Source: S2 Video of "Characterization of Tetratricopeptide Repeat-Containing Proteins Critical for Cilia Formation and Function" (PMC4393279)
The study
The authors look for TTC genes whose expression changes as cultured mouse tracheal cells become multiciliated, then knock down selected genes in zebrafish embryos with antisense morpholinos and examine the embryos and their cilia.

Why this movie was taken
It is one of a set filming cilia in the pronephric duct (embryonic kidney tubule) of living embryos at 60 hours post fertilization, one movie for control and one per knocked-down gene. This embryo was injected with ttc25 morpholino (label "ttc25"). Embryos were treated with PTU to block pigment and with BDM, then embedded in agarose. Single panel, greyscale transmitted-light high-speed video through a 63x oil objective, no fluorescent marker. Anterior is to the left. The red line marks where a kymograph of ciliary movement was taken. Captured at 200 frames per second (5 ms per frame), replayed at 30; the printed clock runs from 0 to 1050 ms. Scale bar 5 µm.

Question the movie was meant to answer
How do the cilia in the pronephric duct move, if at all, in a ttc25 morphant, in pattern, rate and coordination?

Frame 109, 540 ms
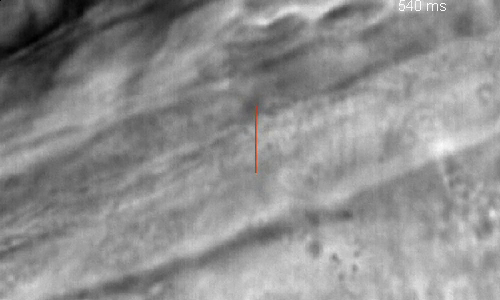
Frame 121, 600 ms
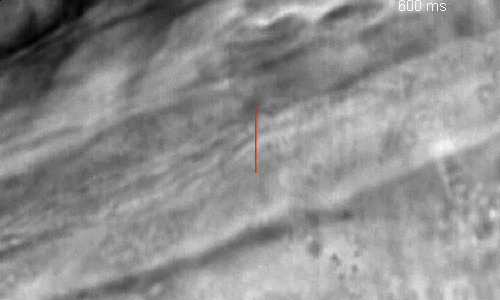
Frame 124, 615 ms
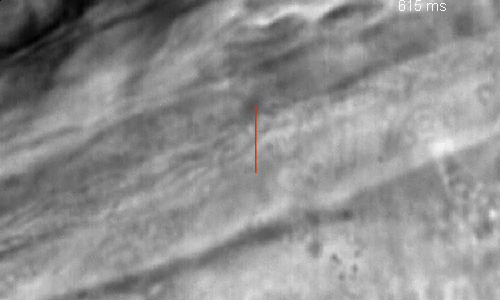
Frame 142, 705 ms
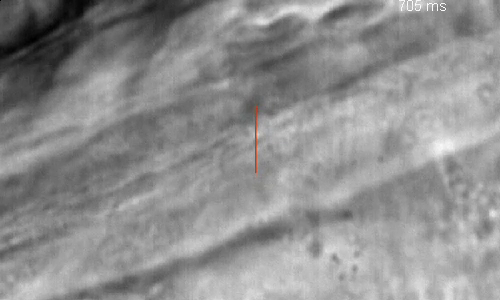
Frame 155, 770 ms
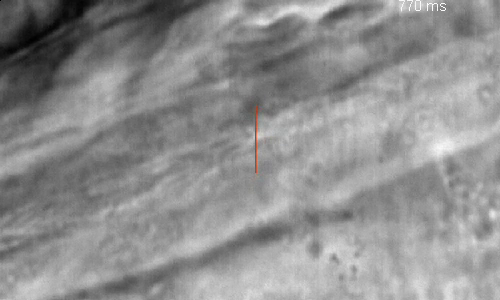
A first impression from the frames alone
Cilia start, stop and restart beating within one second while neighbours in the same tubule keep going. The frames show a bout at about 540 to 625 ms, near-stillness at about 640 to 760 ms, and a stronger bout from about 825 ms that weakens after 975 ms. Over the same period, streaks 13 µm anterior keep roughly 25 to 30 beats per second and the anterior edge bundle about 35 to 38. Loss of outer arms is expected to slow or weaken beating; on its own it does not predict switching between a full rhythm and near-rest. Inference: with few motors, these cilia may sit close to the threshold for oscillation, so small changes in load, calcium or flow turn the rhythm on and off. Cilia leaving the thin focal plane are the main alternative.

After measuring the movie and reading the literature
Some knockdown kidney cilia beat in bursts
In one zebrafish embryo with ttc25 knocked down, cilia at one spot in the kidney tubule lie almost still, beat for a few strokes, rest and beat again within a second; a similar stop-and-go was seen after knockdown of another gene (ttc9c) but not in the single control movie.

What cannot be tested here comes first. With one plane, one embryo per condition and no labelled cilia, neither the identity of a cilium through a rest nor any cause can be proved.

The described event is there. At the red line of the ttc25 movie the cilia are almost quiet for half a second, beat weakly at about 25 Hz at 500-630 ms, nearly rest until about 760 ms, and beat strongly at 27 Hz at 825-985 ms, with excursions of 1.2-1.5 µm. Motion falls to 4% of its peak. The near-rest includes a slow 0.6 µm glide. Drift, repeated frames and compression do not explain it. One rule applied to all movies finds pausing in 42 of 70 strongly moving tiles in ttc25, 11 of 27 in ttc9c, 18 of 96 in ttc4, 0 of 8 in ttc36 and 0 of 134 in the control; ttc39c (56 of 72) is confounded by slow-moving objects. Tiles are not cilia.

Is it only focus? Evidence is mixed for the ttc25 site. For a true stop: a sharp streak stays on the beating path at 0-140 and 640-675 ms, and 34 of 42 pausing tiles keep most of their contrast. Against: several of the strongest tiles keep only 62-73% at about 275-340 ms, and contrast fails at 400-500 ms. I put a true stop there at 70%. In ttc9c one streak lies still at 120-510 and 745-890 ms, at least as visible as when it strokes, while cilia close by keep about 10 Hz. That is the cleaner case.

Neighbours are only partly steady. The anterior edge bundle holds 36-38 Hz; streaks 13 µm away wax and wane, yet beat hardest while the line rests.

The proposed cause, too few outer-arm motors near a threshold, is untested. The ttc9c case argues against a cause unique to outer arms. The paper's reporter and rescue figures do not include ttc25, so knockdown specificity is also open.

The paper reports slowing, lost synchrony and paralysis, not rests. Its rate, from five complete cycles, would miss them, and its ttc25 kymograph shows waxing and waning but no long rest. Zebrafish docking-complex and dynein-assembly mutants already have cilia classed as irregular or immotile. What remains is a new case of a known kind, and a practical hint: record time active as well as rate.

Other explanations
1. Focal-plane exit or exchange between cilia of the bundle: about 25% for the ttc25 site. For: rest ratios of 0.62-0.73 in several of the strongest tiles; contrast loss at 400-500 ms; weak streak at x=275, 700-760 ms. Against: streaks in view at 0-140 and 640-675 ms; the ttc9c case.
2. Load from crowding, entanglement or debris as the cause of real pauses: about 25%. For: crowded bundle; the resting streak glides as if carried. Against: the ttc9c streak looks isolated. Untested.
3. Outer-arm loss near an oscillation threshold (first reader), as cause: about 15%. For: TTC25 is a docking-complex member; isolated Chlamydomonas axonemes go from quiescent to oscillating at a critical ATP level. Against: no dynein measurement; same behaviour in ttc9c. Also, ttc25 is absent from the reporter assay (S3 Fig) and the rescue (Fig 2C, D), so even knockdown specificity is unshown for this gene in those figures.
4. Morpholino toxicity, ill health, or BDM acting on weak cilia: about 20%. The methods give BDM for all embryos, and the one control did not pause, so BDM alone is unlikely. Untested otherwise.
5. Codec, drift, dropped frames: below 3%.

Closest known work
NEAREST OPENED: PMC10139691 (search passages), zebrafish armc4 and calaxin docking-complex mutants; Kupffer's vesicle cilia classed by kymograph as rotating, irregular or immotile. Same: docking-protein loss gives irregular or immotile cilia in zebrafish. What is left as new: a pronephric site that rests and restarts within one second, and a like case in ttc9c. I cannot exclude that their 'irregular' class includes pauses; its figure was not seen.
PMC6008050 (search passages): zebrafish dynein-assembly (PIH) mutants, same three classes in Kupffer's vesicle, so irregular motion is not special to docking loss.
PMC3555744 (abstract, opened): 'flanders' and ccdc114 loss lowers beat rate in Kupffer's vesicle and kidney; no pauses described.
PMC7423358 (passages): axonemes near the critical ATP level for oscillation; an idea, not a genetic case.
PMC7817014 (passages): CFAP53 binds TTC25; Dnah9 knockout trachea beats slower with reduced angle; no pauses in the passages returned.
PMC5349678 (abstract only, not opened): Chlamydomonas oda3-6, slow-jerky swimming.
PMC8393663 (opened): only a gene table returned, listing TTC25 as ODAD4.

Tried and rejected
Codec freezing, drift and duplicate frames: rejected. Whole-region contrast as a focus test: uninformative, fixed structure dominates. Track at x=268 locked on a fixed stripe; tracks at x=248 and 275 jump between ridges. Tile count: tiles are not cilia and neighbouring tiles are not independent, so it is a rule applied alike to all movies, not a statistic; ttc39c not usable as a repeat because of slow moving objects. The bout at the line in ttc36 is too close to noise. Search on BDM and ciliary beating found nothing useful. The original TTC25 mouse/human paper did not come up.

